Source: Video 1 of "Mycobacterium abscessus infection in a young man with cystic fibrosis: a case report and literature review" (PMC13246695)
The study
The authors describe a 21-year-old man with a 6-year history of recurrent cough, purulent sputum and bronchiectasis with airway infection, and the tests used to look for the underlying cause.

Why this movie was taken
As one of those tests, ciliary motion of the patient's nasal epithelial cells was examined ex vivo. The frames show one greyscale transmitted-light view with no fluorescent marker. The tilted picture, dark border and fine striped pattern suggest that a monitor was filmed, so some whole-picture shift may come from the camera. There is one panel, with no labels, clock or scale bar. The file has 169 frames; the recording rate, playback speed, magnification and any treatment of the sample are not given. No label identifies the structures in view.

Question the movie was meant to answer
Do cilia on the patient's nasal epithelial cells move, and if so, how fast and in what pattern?

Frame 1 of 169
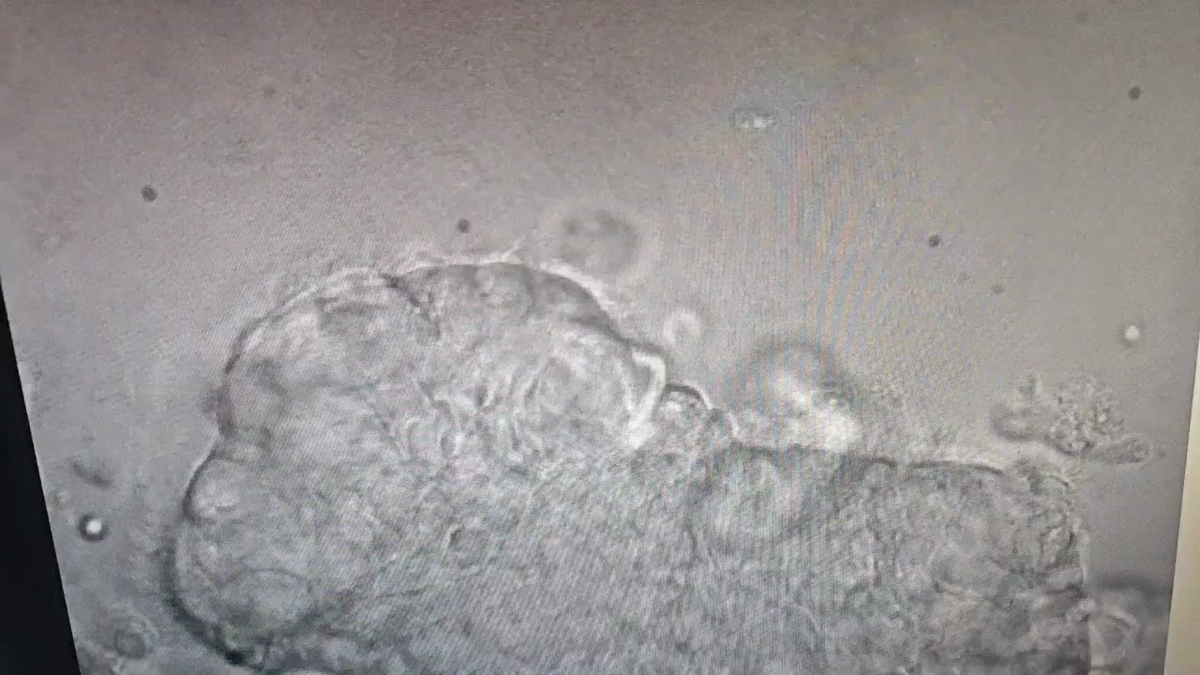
A detached strip of epithelium, probably brushed from the patient's nose, lies in fluid with its cells still joined. The cells bulge at the edge into rounded contours, which suggests that their apical faces line much of the free margin. In healthy airway, each multiciliated cell carries some hundreds of motile cilia. Dynein arms slide the microtubule doublets of each axoneme, and the links between doublets turn sliding into bending. Each cilium makes a fast power stroke and a slower recovery stroke, and neighbours beat slightly out of step, so waves sweep mucus and trapped bacteria away. If that fails, mucus stays and infection recurs, which would fit this man's cough and bronchiectasis, though other causes could too. The movie therefore asks whether his cilia beat, and how.

At this moment the tissue holds together with clear cell borders, so it may still be alive, but appearance cannot prove that. A faint, hair-like fringe along the crest of the large dome and the flatter shelf beside it is probably cilia; stretches of the flank look bare or are out of focus. Loose cells or debris and small particles float nearby and could later reveal flow. One still frame cannot tell beating cilia from immotile ones.

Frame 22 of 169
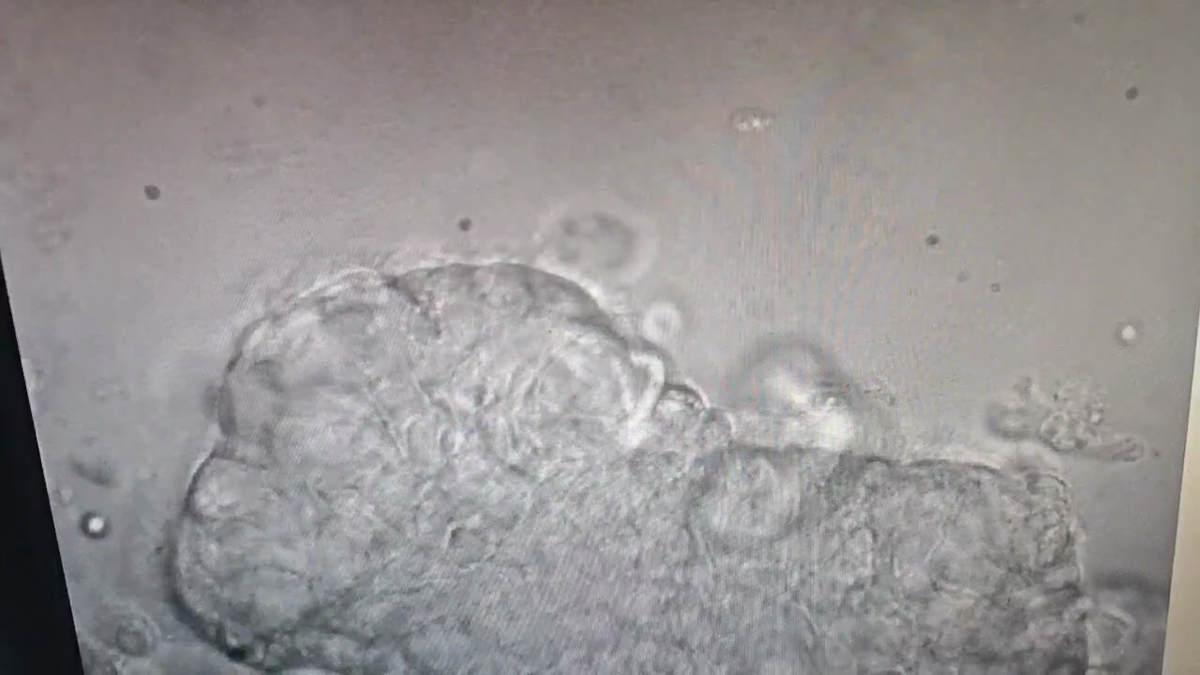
The cilia along the dome's crest and shoulder are moving. Their fine strands take up a new arrangement every few frames, so that after about six frames the shoulder fringe is hardly recognisable, while the cell borders and the texture inside the cells just beneath it stay almost the same. Flicker or a focus change of the whole picture would alter both alike, so active bending by dynein is the likely cause. The shelf's fringe changes too, less strongly. Fine detail is redrawn only about every fourth frame, and healthy nasal cilia beat about 10 times a second [PMC7545929], so single strokes cannot be followed.

The fluid moves as well. The small round body beside the dome, perhaps a shed cell or vesicle, travels about one body width toward the dome's flank, and a small dark particle high above the shoulder drifts outward and slightly down. Several other dark specks keep their spacing exactly, so they are probably stuck or lie in the optics and cannot report flow. The larger loose cell above the crest stays put, and the strip keeps its shape.

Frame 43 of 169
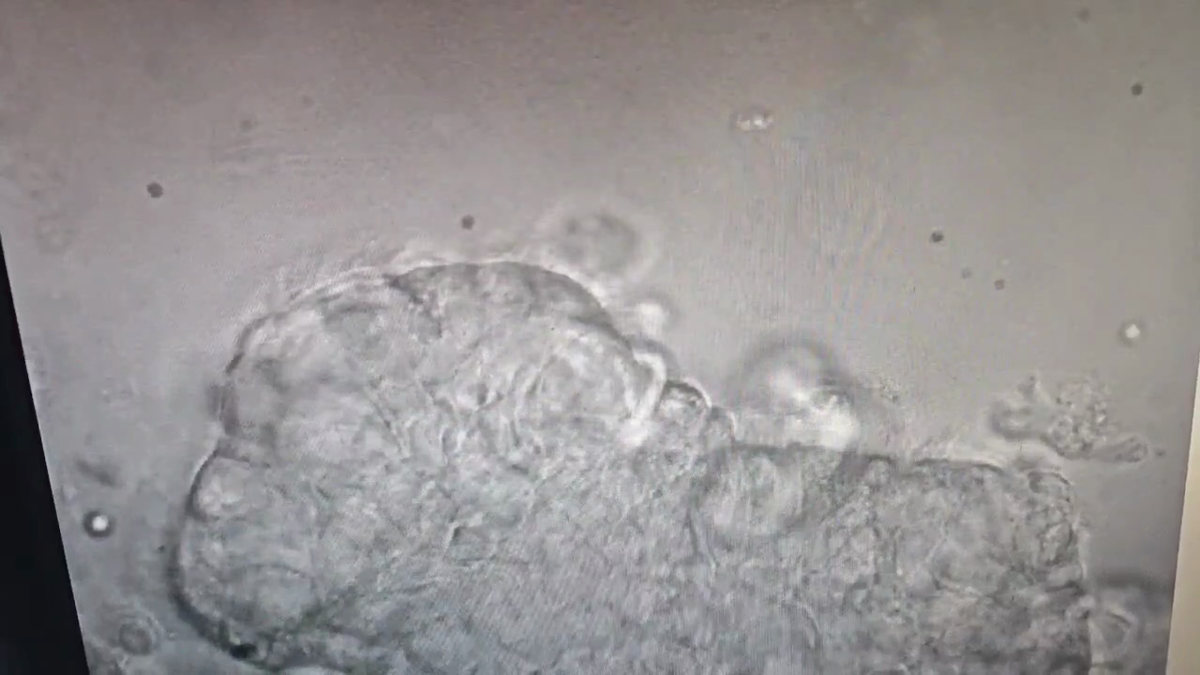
The fluid above the crest is being carried round rather than drifting at random. A faint pale body, perhaps a mucus droplet, lifts away from the crest beside the large loose cell and then swings across toward the shoulder side. The dark particle above the shoulder keeps descending on that side, and the small round body slows as it nears the dome's opposite flank and begins to rise along it. Three free tracers on curved paths near a moving ciliary fringe suggest local ciliary pumping, although convection could also turn fluid. The round body changes from a ring to a bright-centred disc, so it is also changing depth.

The shoulder cilia keep rearranging every few frames, from a faint fringe to separate, more upright strands and back, above cell borders that hardly change. No power and recovery stroke can be separated, so rate and coordination stay unknown. On the flank, a dark, blurred patch sits at the notch between two bulging cells and broadens midway without leaving the margin, as a tuft of cilia or strand of mucus would.

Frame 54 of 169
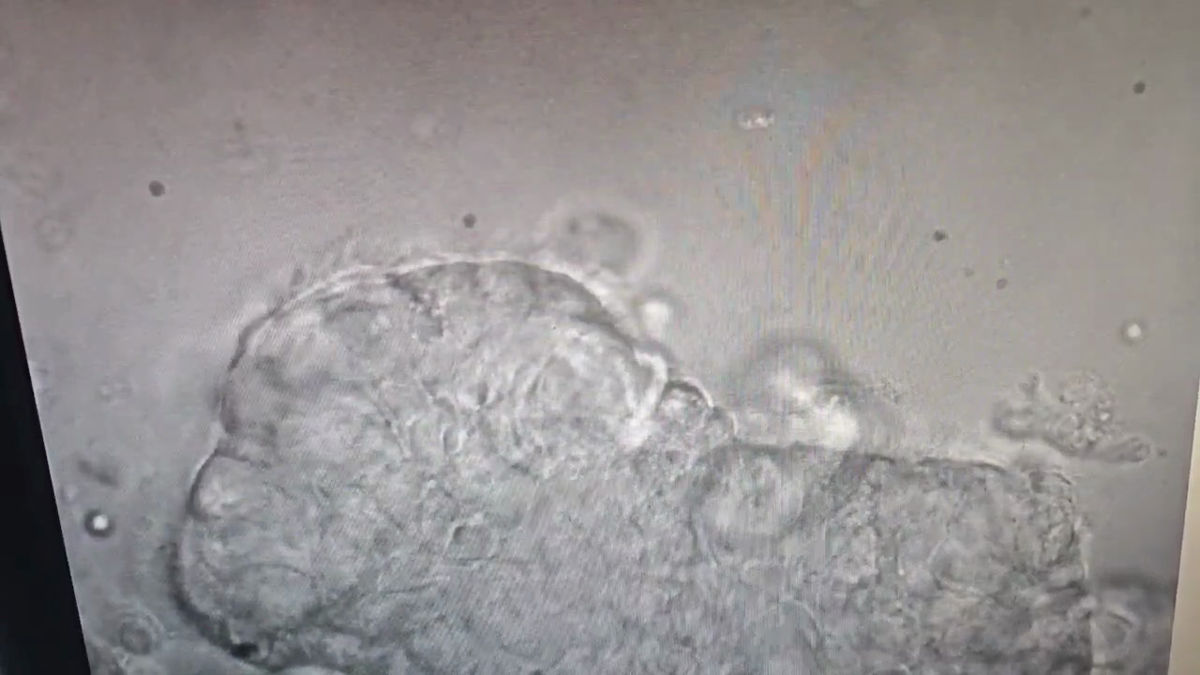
The small round body beside the dome turns round: it reaches its closest point to the flank early in the interval, pauses, then starts to move away again. Since it had been rising along the flank, this looks like a particle following a curved stream past the cilia rather than one settling onto the cells. The pale body above the crest continues toward the shoulder side, and the dark particle above the shoulder keeps descending, so fluid is moving on both sides of the crest.

The shoulder cilia go on changing posture. Their tufts begin as pale strands, lose definition midway, then stand out as short, darker strands, while the cell margin beneath barely changes. This fits active bending by dynein; passive cilia in so slow a stream would be expected to lean steadily instead of rearranging every few frames. Fast beating would be undersampled here, so no stroke or wave can be followed.

The blurred patch on the flank stays in place and thins against the margin, so it is attached, perhaps a clump of cilia. The bright round particle nearby moves only with its surroundings, so it reports no flow there. The cells keep their rounded, joined shape.

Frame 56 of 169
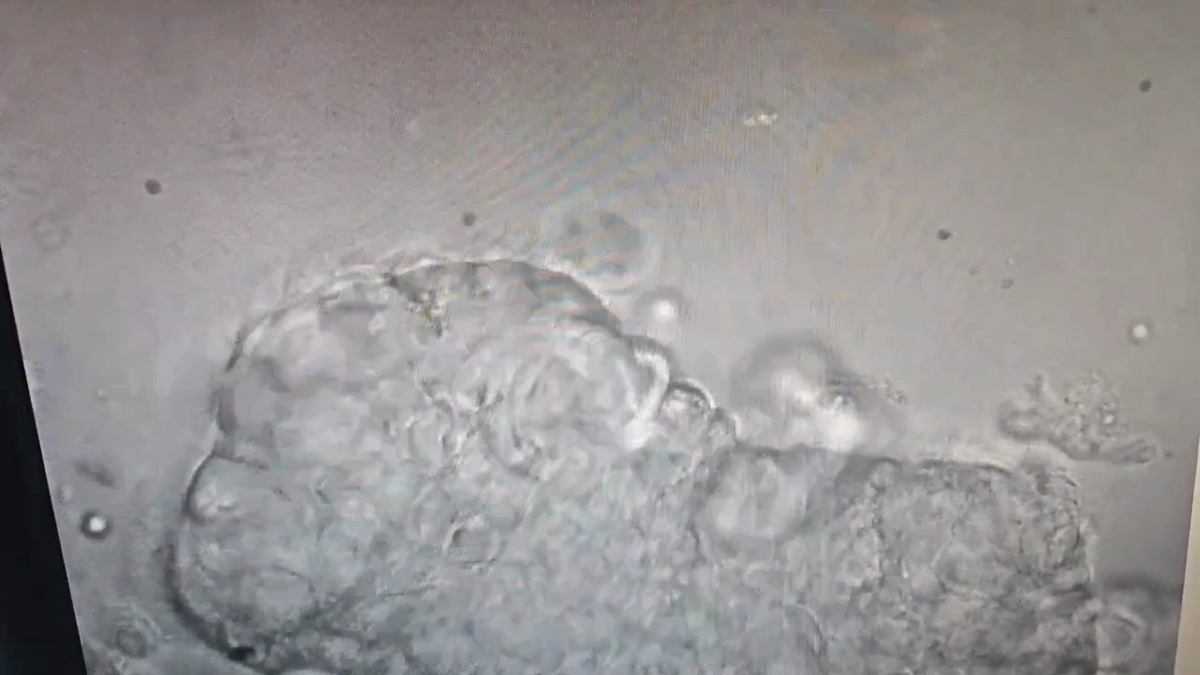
Fluid is carrying the small round body away from the dome's flank: over just two frames it shifts outward by about a quarter of its own width relative to the neighbouring cells, continuing the turn it had begun. The filmed picture widens slightly at the same moment, but this is too small to account for the step.

The bright round particle off the opposite flank seems to step outward too, but the cell margin beside it and the nearby debris move almost equally, so it gives no evidence of flow.

The shoulder tufts lose definition, and so does fine texture inside the cells, while the stripe pattern over the picture changes. The filming camera or the video coding therefore explains this change, and it adds nothing for or against dynein-driven bending. The blurred patch on the flank fades with the same loss of detail but stays attached. The epithelium itself keeps its shape and joined borders.

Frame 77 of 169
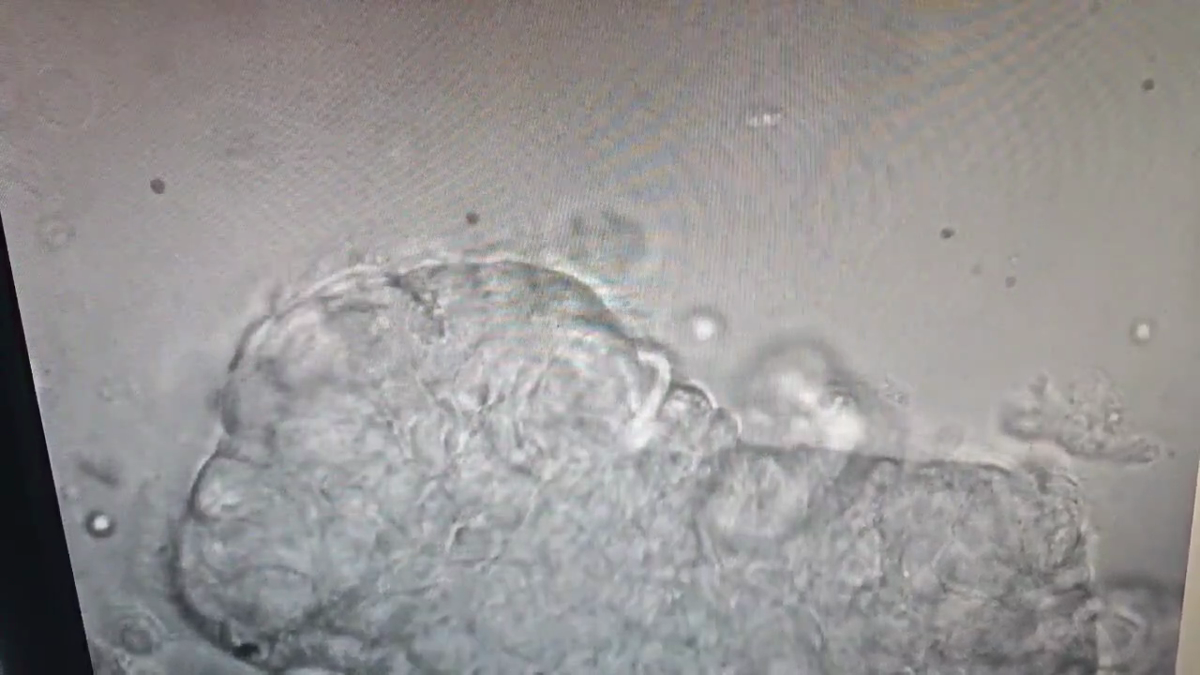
The fluid between the dome and the shelf carries the small round body outward at its fastest yet. The body moves about one and a half of its own widths away from the flank, then slows and nearly stops. It also sharpens, so it changes depth as it goes. On the other side of the crest, the pale body reaches the shoulder side of its path and turns down toward the epithelium, while the dark particle sinks toward the shoulder. The round body curves one way and the pale body the other, which suggests two small eddies, one on each side of the crest. Beating cilia are the likely drivers; convection remains possible but would be expected to move fluid more broadly.

The bright particle off the far flank moves only with the picture, so it shows no flow there unless it is stuck.

The shoulder cilia rearrange every few frames without a stroke that can be followed. The patch at the flank notch darkens and bulges outward midway, then fades slightly while remaining rooted, so an attached ciliary tuft or mucus strand fits. The epithelium stays intact.

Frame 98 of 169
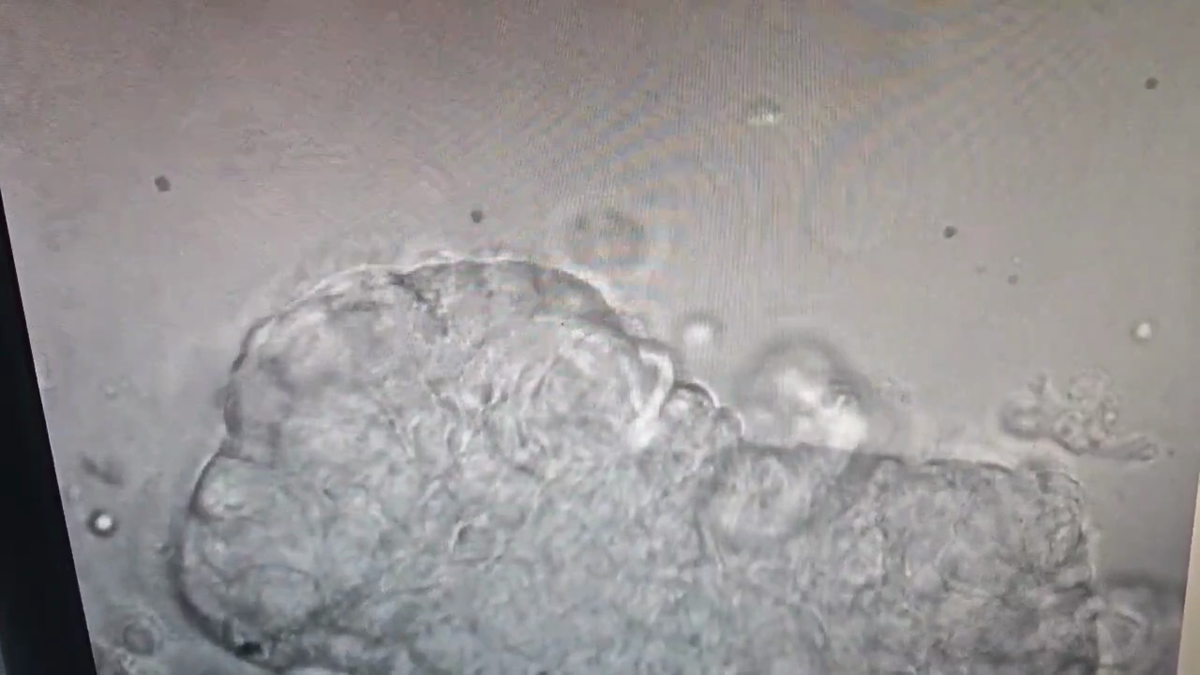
The fluid above the crest is turning back toward the epithelium. The pale body sinks on the shoulder side and, late in the interval, begins to move close above the crest in the direction of the large loose cell, opposite to its earlier course higher up. This is what a tracer in a closed eddy does. The dark particle continues down toward the shoulder. On the other side, the small round body nearly stalls and then edges back toward the dome's flank, now on a lower path than the one it left by; its reversal therefore also fits circulation and does not argue against a ciliary current.

The shoulder cilia appear as separate strands at some moments and as a soft fringe at others, still above nearly unchanged cell borders. Beat rate and stroke pattern remain unreadable at this sampling.

On the opposite flank, the patch at the notch thins abruptly and then partly returns while staying rooted, consistent with an attached tuft of cilia. The epithelium stays intact.

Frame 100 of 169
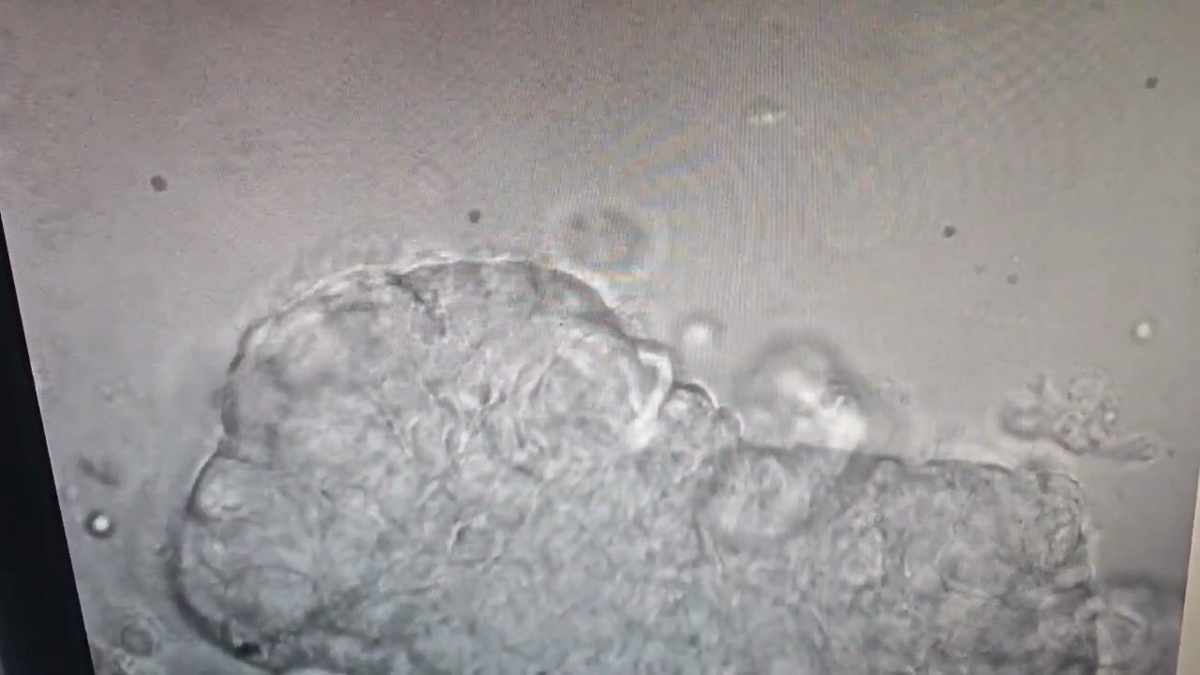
The epithelium and its surrounding fluid show no clear change over these two frame steps. The cells keep their joined, rounded borders, and the small round body and the pale body above the crest hardly move, as expected for slow tracers over so short a time. The blurred patch at the notch remains rooted to the cell margin.

The cilia on the dome's shoulder show slightly crisper strands at the end, but texture inside the cells and the background sharpens too, so this is probably video refresh rather than dynein-driven bending. No stroke or wave can be followed, and stillness here does not count against the ciliary movement seen before.

The bright particle off the flank steps outward, but the nearby cell margin and specks shift similarly with the filmed picture, so it gives no evidence of flow.

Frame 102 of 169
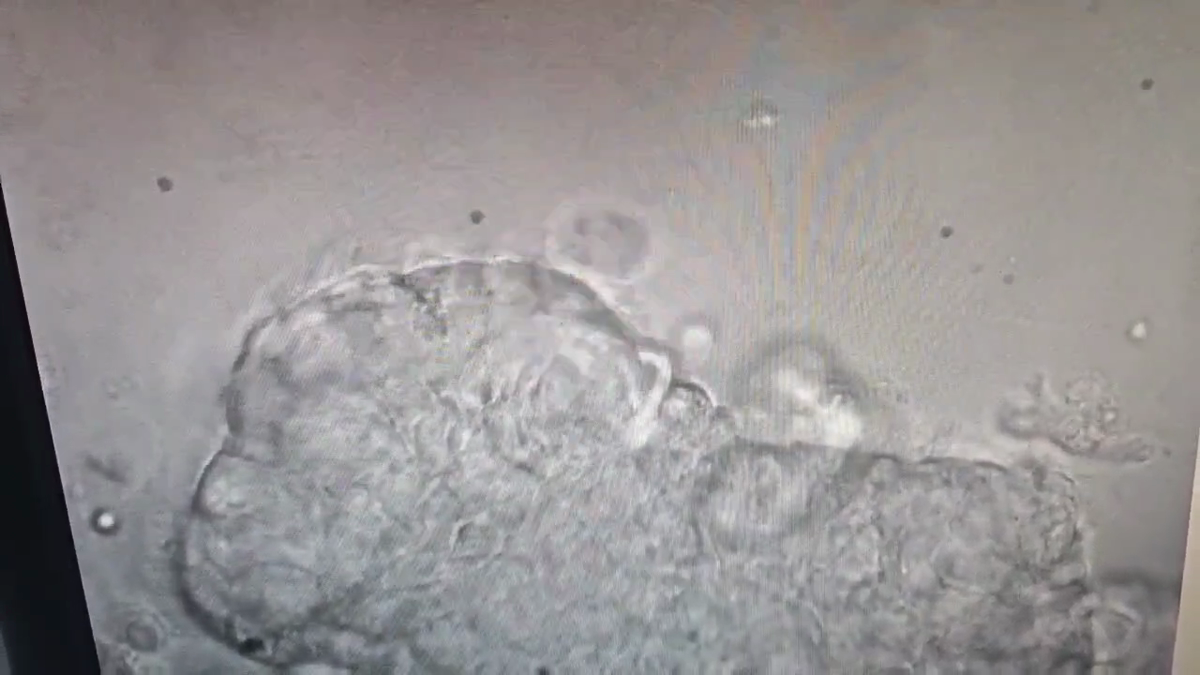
The cilia on the dome's shoulder look different at the end of this interval: they stand as short, dark, upright strands for two frames, then appear as longer, paler strands leaning away from the crest. Given how the fringe has kept rearranging, some of this is probably real bending, but this particular step cannot be counted. The filmed picture shrinks, its stripe pattern changes and fine detail is refreshed at the same moment, and the large loose cell turns paler with a brighter rim, so the filming camera altered everything at once. No return stroke or travelling wave can be seen across two steps.

The patch above the notch changes from a soft blob to a brush-like edge while staying attached. That texture fits a ciliary tuft better than a mucus strand, though the sharper picture may be what reveals it. The bright particle off the flank moves inward with the fixed specks as the picture shrinks, so it gives no evidence of flow. The epithelium stays intact.

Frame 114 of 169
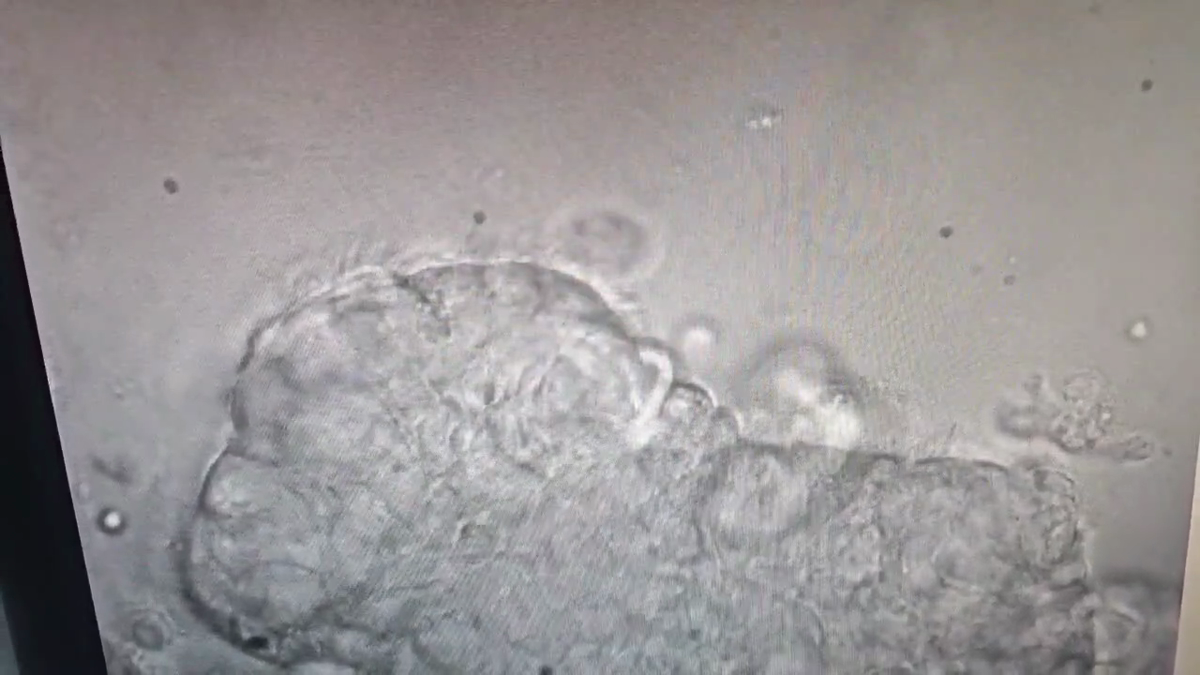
The fluid just above the crest sweeps the pale body quickly from the shoulder side toward the large loose cell, about three quarters of that cell's width in a dozen frames. This is the fastest stretch of its path and lies on the side of the loop facing the cilia, so the fringe is the likely driver; bulk convection would not obviously be fastest there. The direction also shows that the cilia's combined push here runs along the surface from shoulder to crest, even though single strokes cannot be followed. The pale body is faint at this point, but it can be traced from position to position. The dark particle keeps sinking toward the shoulder, so fluid is descending at the start of that stream.

The shoulder cilia again change posture: long, pale strands lean away from the crest, soften midway, then give way to shorter, finer strands. The cell margin stays the same and the loose cell changes little, so bending explains this better than focus.

The small round body on the other side hardly moves, the patch at the notch stays as a small attached bump, and the epithelium remains intact.

